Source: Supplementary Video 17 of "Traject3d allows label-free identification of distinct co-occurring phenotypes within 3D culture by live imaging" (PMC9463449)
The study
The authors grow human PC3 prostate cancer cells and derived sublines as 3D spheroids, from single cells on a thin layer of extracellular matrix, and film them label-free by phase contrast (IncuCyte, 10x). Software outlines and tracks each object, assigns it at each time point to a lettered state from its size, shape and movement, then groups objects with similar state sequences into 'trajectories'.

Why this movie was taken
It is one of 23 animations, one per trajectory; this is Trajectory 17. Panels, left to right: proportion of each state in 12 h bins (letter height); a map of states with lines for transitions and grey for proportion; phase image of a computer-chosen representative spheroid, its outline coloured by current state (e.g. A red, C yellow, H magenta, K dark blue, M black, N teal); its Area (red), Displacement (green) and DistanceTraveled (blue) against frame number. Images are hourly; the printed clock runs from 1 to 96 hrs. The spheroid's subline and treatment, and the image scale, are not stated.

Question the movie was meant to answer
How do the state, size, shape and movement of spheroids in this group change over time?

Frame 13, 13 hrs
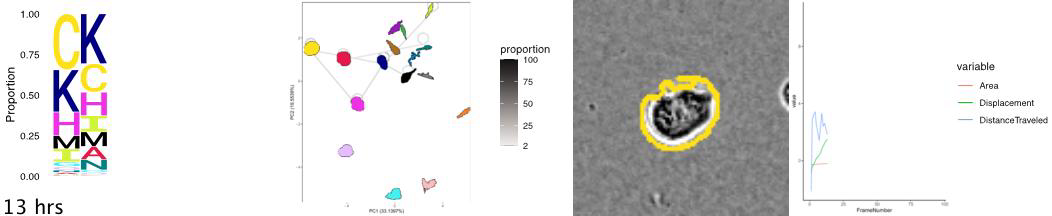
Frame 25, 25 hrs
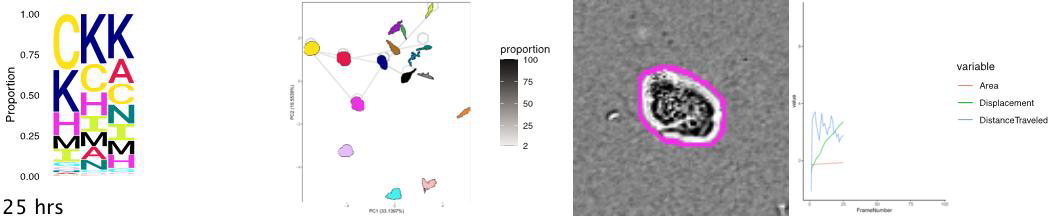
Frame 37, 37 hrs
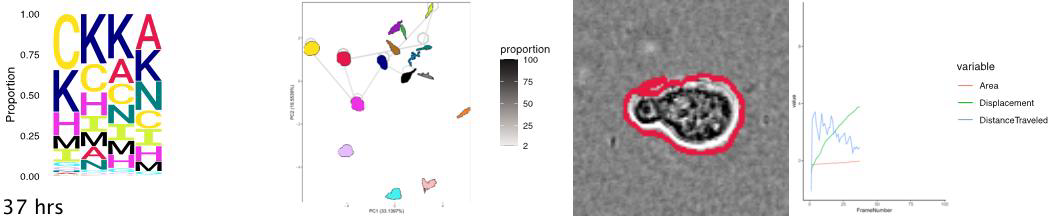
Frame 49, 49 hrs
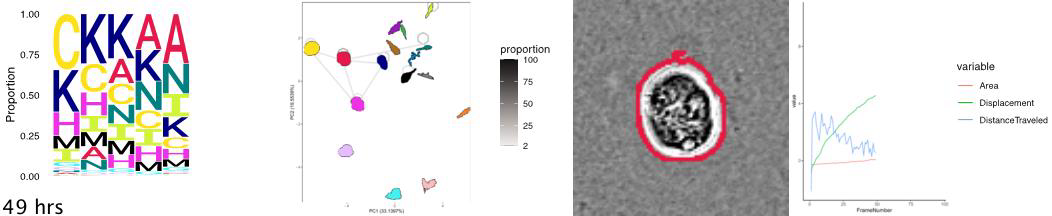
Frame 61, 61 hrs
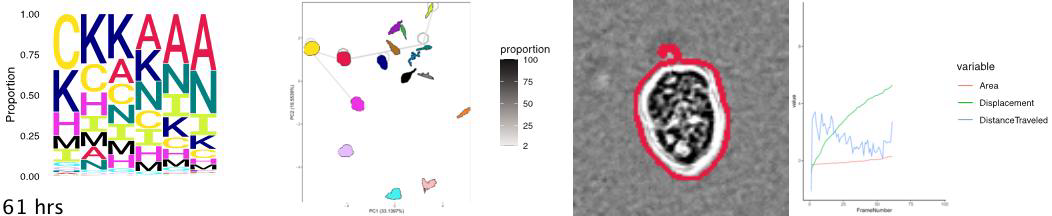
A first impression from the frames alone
Travel stops as the forward cell is drawn back and the cluster rounds up. Seen: a small knob at 37 h becomes a larger lobe at 39 h and a full rounded cell on a narrow neck at 41 h. By 44 h there is only a compact ball, and by the earlier notes the cluster has almost stopped by 45 h and never resumes sustained travel. The fastest drift came in the preceding hours, while it was lobed. Inference: net movement may require an elongated cluster with a distinct front cell, and retrieval or rounding may remove that polarity. A rise in cohesion or loss of matrix grip could cause both changes. One object gives only the order of events.

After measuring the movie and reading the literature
A travelling tumour cluster stops and rounds up
One small prostate cancer cell cluster crept across its matrix for about 40 hours, stalled, pulled a stretched-out front cell back in, became a ball and did not travel again; whether its change of shape caused the stop cannot be told from this one object.

The decisive tests, aligning many Trajectory 17 spheroids and perturbing them, cannot be run here: one such object is available. In that one object the stop is real. The crop follows the cluster, so I recovered its path by registering the matrix texture outside the outline. A fixed pale patch used as a check stays near its predicted position at nearly all hours from 34 h. The cluster runs persistently left at about 11-18 px/h from 12 to 37 h; from 45 to 90 h it makes about 1 px/h of net progress.

The shape events are also real: a forward knob at 37 h, two lobes, a brief compact form at 40 h, a rounded cell on a neck at 41 h, a ball by 44-45 h. The order differs from the first reader's. The two-line fit breaks at 40 h, with 39 and 41 h nearly as good; the outline's centre then swings forward only while the front cell is stretched out. Lasting advance had apparently ended before that cell was pulled back. The fastest sustained drift was earlier, about 23-31 h, where registration is weakest.

Does travel need an elongated cluster with a front cell? The evidence is mixed. While the cluster is motile, more elongated hours are faster. At equal moderate elongation it moved at a median 9.8 px/h in 20 early frames but 1.8 px/h in 12 late ones, so moderate elongation is not enough. Yet this ratio misses lobes, a truly round early cluster was sampled once, and no late frame was strongly elongated. Cause and companion therefore cannot be separated. I slightly favour a lasting loss of net migration with rounding alongside; a local matrix feature, sinking or maturation also remain. Of five other movies, one (Trajectory 15) weakly repeats lobing, rounding and stopping, and Trajectory 7 elongates strongly with little travel.

The paper calls this group extremely motile, typified by round state A. Fig. 6g and Supp. Fig. 11B show the same object in re-centred crops that hide the stop. Group Displacement rises to about 75 h, which speaks against a common stop. Still, this representative carried the state A outline in all 21 frames I viewed between 45 and 76 h, when it was stationary. State A has raised Displacement but not DistanceTraveled, so its label may remember past travel; that is inference. Supp. Figs 10, 12 and 15 were not opened as images.

Cancer spheroids that become smooth with immotile cells are known, so this is a new case of a known kind.

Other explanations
1. Front-cell retrieval or loss of the lobed form removes the polarity needed for travel (the reader's idea), about 25%. For: stop and rounding fall within about 5 h; the lobe is on the travel side; lobed or strongly elongated form never returned and neither did travel. Against: advance ended before retrieval; moderate elongation returned (AR 1.40 at 61 h, 1.39 at 73 h) without travel; a T7 object at AR about 5 moved at only about 1-2 px/h in its own pixels.
2. Local matrix feature, loss of grip, or sinking into the gel, about 15%. For: in the lab montage a fixed pale out-of-focus patch lies under or beside the front cell at 41 h; the later halo is thick and complete. Against: the patch's nature is unknown and the cluster passed near another one. Not testable without depth.
3. Growth or maturation (more cells, compaction, a matrix coat), about 15%. For: outlined area doubles from about 4,000 to 8,000 px by 32 h. Against: area rises gradually through the stop, while the stop takes a few hours.
4. Front cell was a mitotic rounding that was reabsorbed, under 5%. Round cell at 41 h; but a similar one at 30 h was followed by advance. Hourly phase images cannot settle it.
5. Artefact of re-centring, stage drift or tracking swap, under 3%, given the landmark check and continuous appearance.

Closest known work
PMC9463449 (opened, passages): same object and group; reports the round, motile state, not the stop.
PMC8358442 (opened), the nearest: ovarian cancer spheroids mature from irregular 'moruloid' clusters with moving cells to smooth 'blastuloid' spheroids with immotile cells, reversed by collagenase removal of the basement-membrane coat. Same: irregular and mobile becomes smooth and still. Differs: suspension, lumen, cell movement within the spheroid and not travel of the whole. Left as new: the hourly order of stall, front-cell retraction and rounding in one travelling PC3-family cluster.
Abstracts only: PMC5382290, running and rotating border cell clusters; PMC6718686 and PMC8129793, disturbed protrusion restriction or actin polarity in border cells; PMC12822358, front protrusions and rear contractility in neural crest clusters.

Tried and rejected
Moderate aspect ratio as a sufficient cause of travel: came out against within this movie, but lobing was not matched. Crop or stage artefact: rejected by the landmark check. T21 could not be segmented and gives no evidence; T7, T16 and T18 were measured but their crops differ in scale, so speeds are not compared across movies. Digitising the group curves failed. Frames 91-96 were left out of the shape-speed comparison: spiky or failed outlines. Searches gave no closer paper.

